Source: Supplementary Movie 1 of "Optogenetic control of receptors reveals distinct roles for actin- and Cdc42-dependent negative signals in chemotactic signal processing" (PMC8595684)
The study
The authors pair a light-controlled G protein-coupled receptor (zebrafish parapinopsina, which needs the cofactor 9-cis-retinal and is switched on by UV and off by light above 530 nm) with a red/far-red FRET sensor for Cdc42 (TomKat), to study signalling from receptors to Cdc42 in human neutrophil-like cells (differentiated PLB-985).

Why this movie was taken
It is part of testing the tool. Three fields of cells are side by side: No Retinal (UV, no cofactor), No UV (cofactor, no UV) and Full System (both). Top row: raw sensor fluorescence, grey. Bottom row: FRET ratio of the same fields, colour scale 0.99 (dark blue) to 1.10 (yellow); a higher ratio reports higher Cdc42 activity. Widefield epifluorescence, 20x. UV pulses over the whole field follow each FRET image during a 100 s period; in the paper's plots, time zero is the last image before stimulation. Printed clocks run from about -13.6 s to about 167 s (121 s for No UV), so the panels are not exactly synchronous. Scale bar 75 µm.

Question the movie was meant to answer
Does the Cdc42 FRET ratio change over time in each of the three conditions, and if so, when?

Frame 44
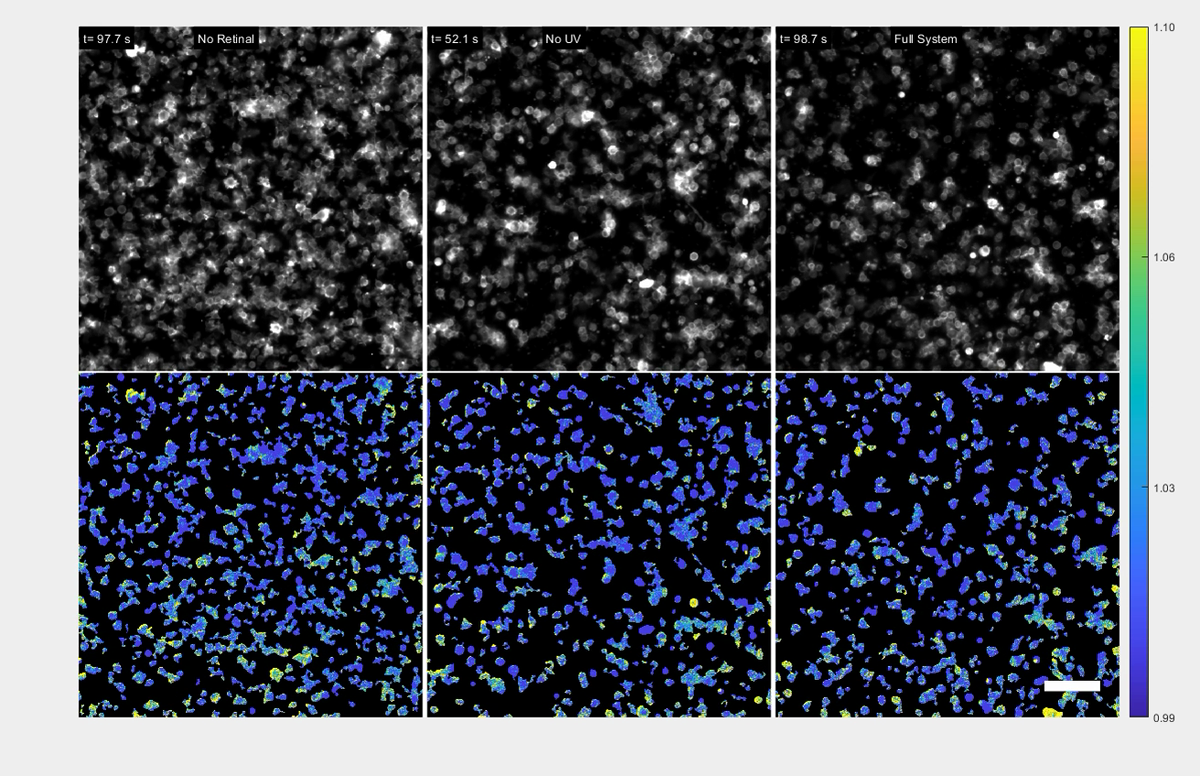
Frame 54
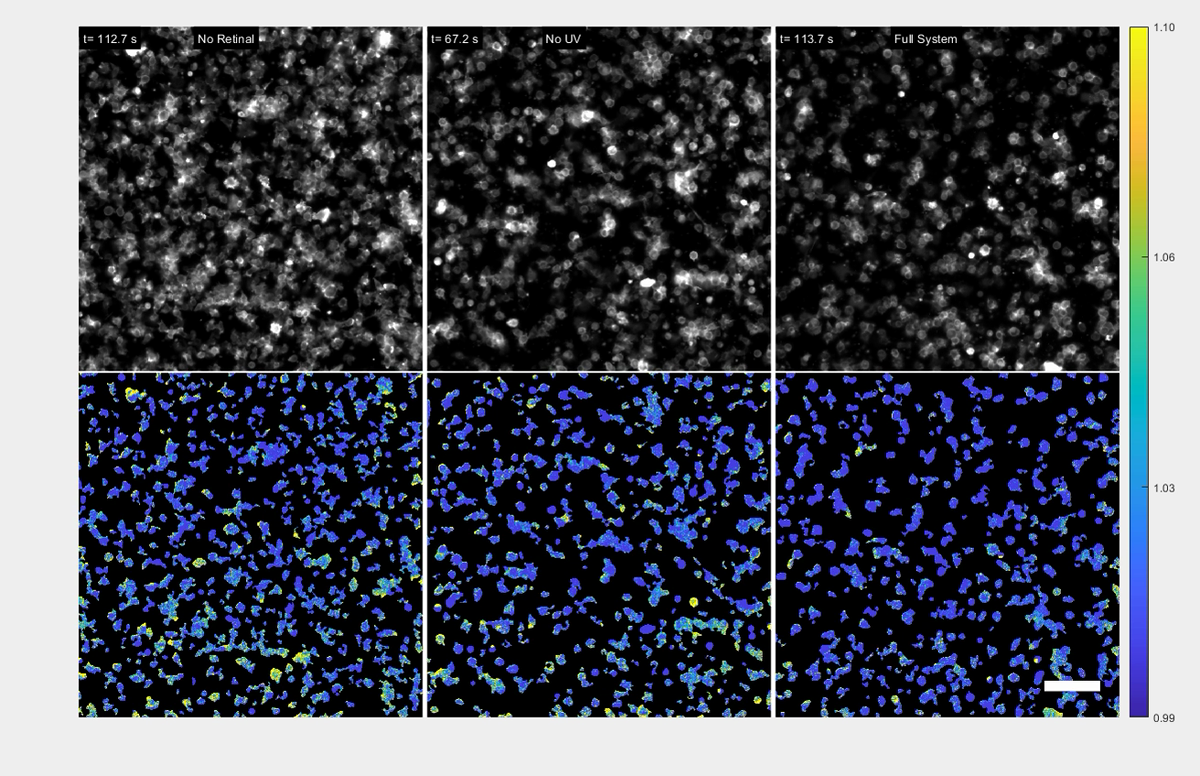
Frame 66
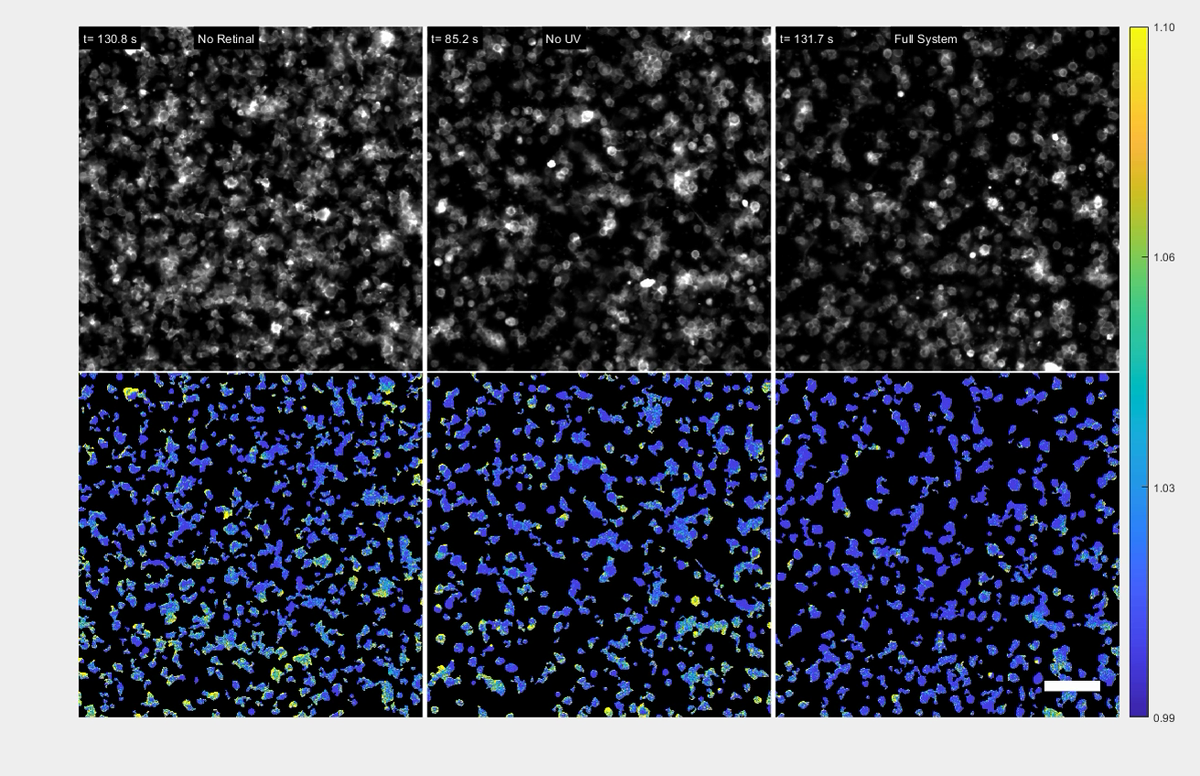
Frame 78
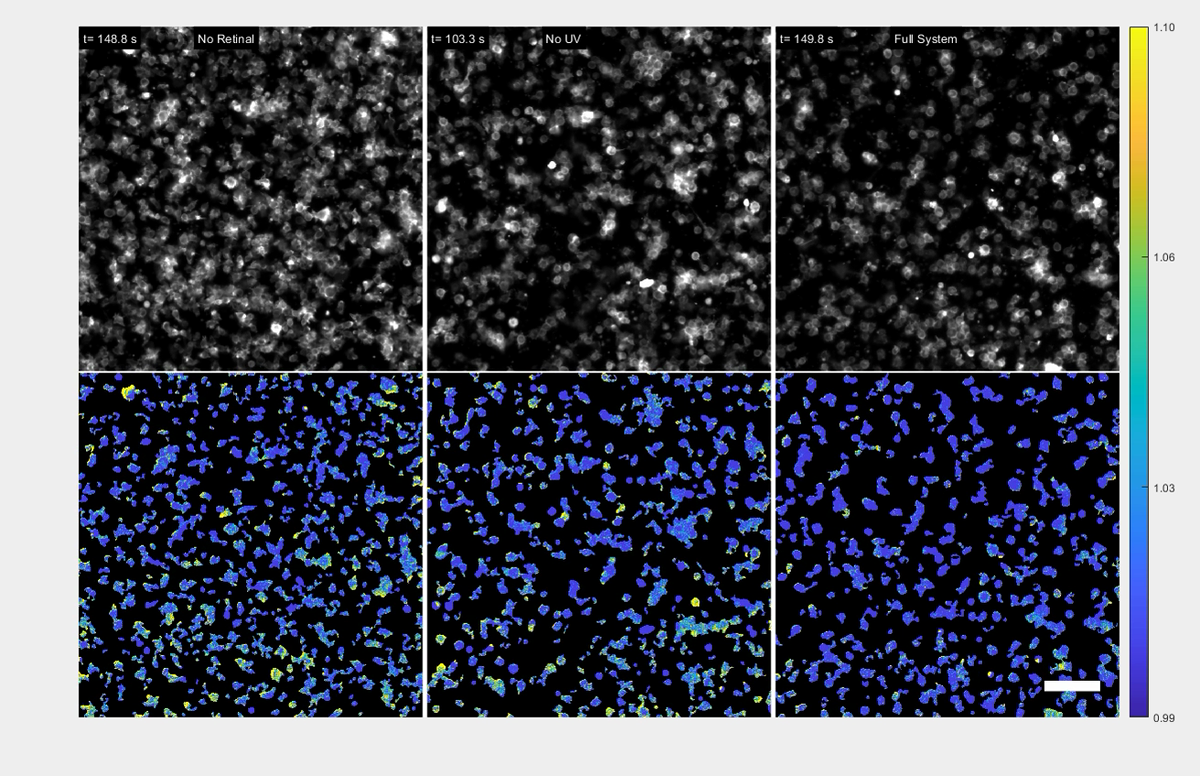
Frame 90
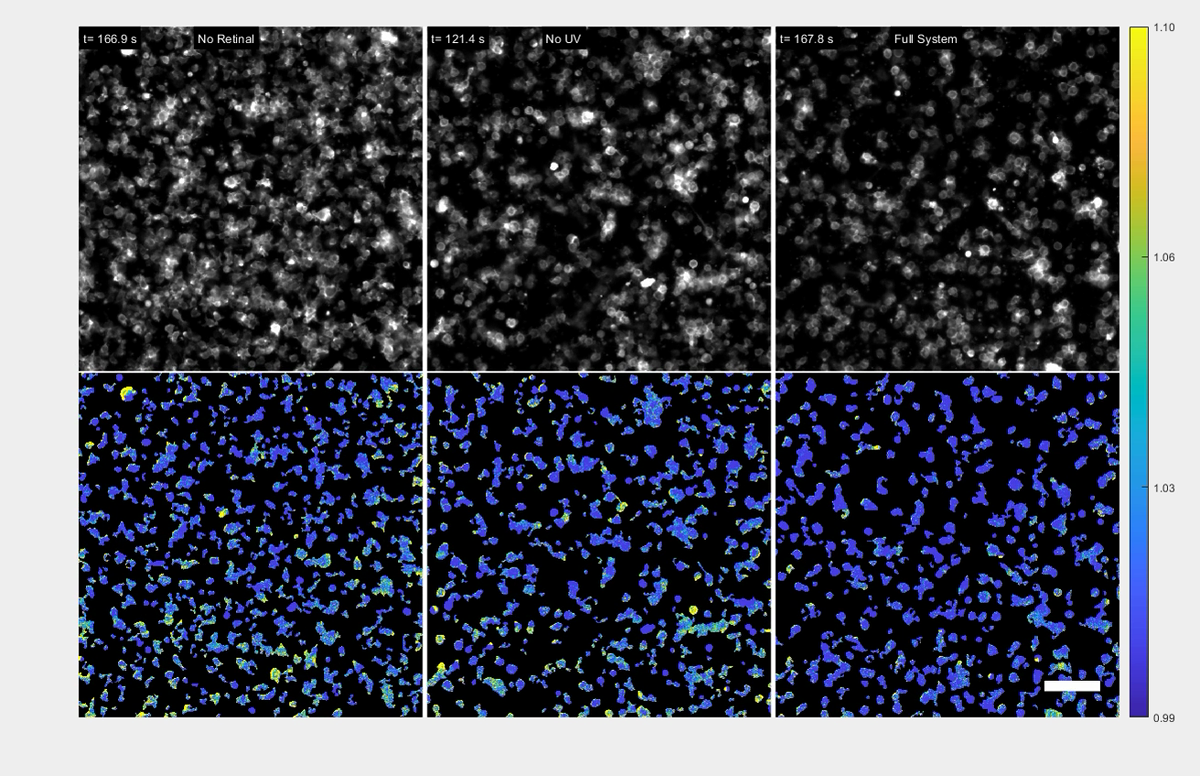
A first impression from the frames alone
Cdc42 ratio settles below its pre-stimulus level and does not recover. After UV ends, most Full System cells become more uniformly low than before stimulation and stay there for over 40 s; the notes put the offset at about an eighth to a seventh of the peak rise. By any given frame, No Retinal has had the same number of sensor exposures and about the same UV series, and No UV has had the same number of exposures. Neither falls comparably, so simple bleaching per exposure or per UV pulse is a weak explanation. Inhibition built up during about 90 s of signalling (retained GAP activity, loss of a basal exchange-factor input, or loss of basal Gi tone through receptor or G-protein desensitization) may outlast the input. Another possibility is that the cofactor-loaded receptor was slightly active before imaging, so the starting level was not a true zero. That idea predicts a similar fall in No UV from its first images, which is not obvious.

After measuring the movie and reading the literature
Cdc42 dips below baseline after light stops
After a long light stimulus to their receptors ends, most trackable cells (72 of 90) end with a lower Cdc42 signal than they started with; the paper plots this for the same experiment and describes the same dip, with recovery in about two minutes, after single pulses.

When the light train ends, Cdc42 activity does not simply return to rest; in most cells it falls past it. Of 90 Full System cells followed through every frame, 72 end lower than they began, against 26 of 49 without retinal and 40 of 104 without UV. Individually, 37 of the 90 fall by more than the pre-stimulus noise and 2 rise. The field mean drops below every pre-stimulus frame from frame 50 and is flat over the last 20 frames; all 16 tiles fall. Intensity and sharpness hardly change.

Some measurements limit this. Only 90 of about 220 objects could be tracked. Cells that began high fall most (r = -0.86), which partly reflects regression to the mean. No Retinal also drifts slightly down. In the single-pulse movie, tiles fall (16 and 14 of 16), but cell counts are weaker: 46 of 80, near chance, and 64 of 93, against 25 of 70 unstimulated. The decisive evidence is the paper's replicate wells, not these videos: 59 wells show a dip of about one third of the rise, larger than the movie's colour scale suggests.

What is seen is the dip and its need for UV plus retinal. What is untested here is its cause. The likeliest account is that the receptor starts a fast activating arm and a slower inhibitory arm that outlives it. The paper's plots fit: the dip is dose-dependent after single pulses, suppressed with the rise by pertussis toxin, and still present after trains in Cdc42-knockout and Latrunculin-treated cells. PAK1 inhibition is mixed: no dip at high power, a small one at medium power. Because pertussis toxin removes both arms, loss of basal Gi or exchange-factor input is not excluded, though second pulses still give near-full peaks. Regulated GAPs are the authors' proposal and are unidentified. Prior receptor activity is unlikely: No UV should fall, and it does not.

So the observation is right and the interpretation partly right. 'Does not recover' describes only the minute filmed: an upturn is visible in the extended plot, and after one strong pulse the baseline is regained in about two minutes.

None of this is new. Fig. 1d plots it, Supplementary Fig. 4 replots it, and the Results name the overshoot after single pulses, its dose dependence and recovery. Rac in HL-60 cells behaves similarly. One small question remains, whether dips after long trains are deeper at medium than at high power, and it rests on eye readings of separate experiments. I score the finding low.

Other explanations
1) Bleaching or UV photoconversion: under 5%. Absent under UV without retinal, PTX-sensitive under the same light, reversible, raw intensity stable. Non-binding sensor test not available.
2) Focus, background or shape change: about 5%. Sharpness, intensity and all 16 tiles argue against; the strong link to starting level (r = -0.86) leaves room for a small edge or regression contribution in the movie, but not in the 59-well plot.
3) Receptor active before imaging, then switched off by imaging light: about 5%. It predicts a fall in No UV; that panel has 22 up and 10 down.
4) Loss of basal Gi tone or GEF input by desensitization: about 15-20% as a main or shared cause. For: PTX sensitivity. Against: second pulses given 7-52 s after the first, at the longer delays from within the dip, still give near-full peaks, about 0.94 of the first at 52 s (Fig. 3b; Supplementary Fig. 2). Not excluded.
5) Endogenous Cdc42 or F-actin as sole source: under 5%. The dip after trains persists in Cdc42-KO and Latrunculin-A (Fig. 6b,d). PAK1 inhibition is mixed: no dip at high power (Fig. 6a) but a dip to about 0.997 at medium power (Supplementary Fig. 4).

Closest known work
PMC8595684 (source, opened): same experiment, same dip plotted; nearest known and complete. Left as new: nothing of substance, except per-cell counts from the video. PMC12874148 (opened): in HL-60 cells Rac falls below its unstimulated level between and after optogenetic PI3K pulses, and a Rac-inhibitor model reproduces it; differs in GTPase and in bypassing the receptor. PMC4272253 (opened): the basic LEGI model predicts undershoot on stimulus removal; Dictyostelium Ras undershoots only in cells with spontaneous basal activity. PMC10553818 (opened for words only, no match). PMC9630474 (listing only).

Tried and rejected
First colour-bar matching lost up to 19% of the mask at peak and gave a dip of only about 5% of the rise; replaced by a green-level measure that recovers the obvious rise. Sensor bleaching, focus, clipping and control drift tested; they do not explain the dip. 'Does not recover' rejected as a lasting change. Size of 1/8-1/7 rejected as too small. My earlier statements that Fig. 1d is flat at the end and that the PAK1 inhibitor leaves no dip were too broad and are corrected.

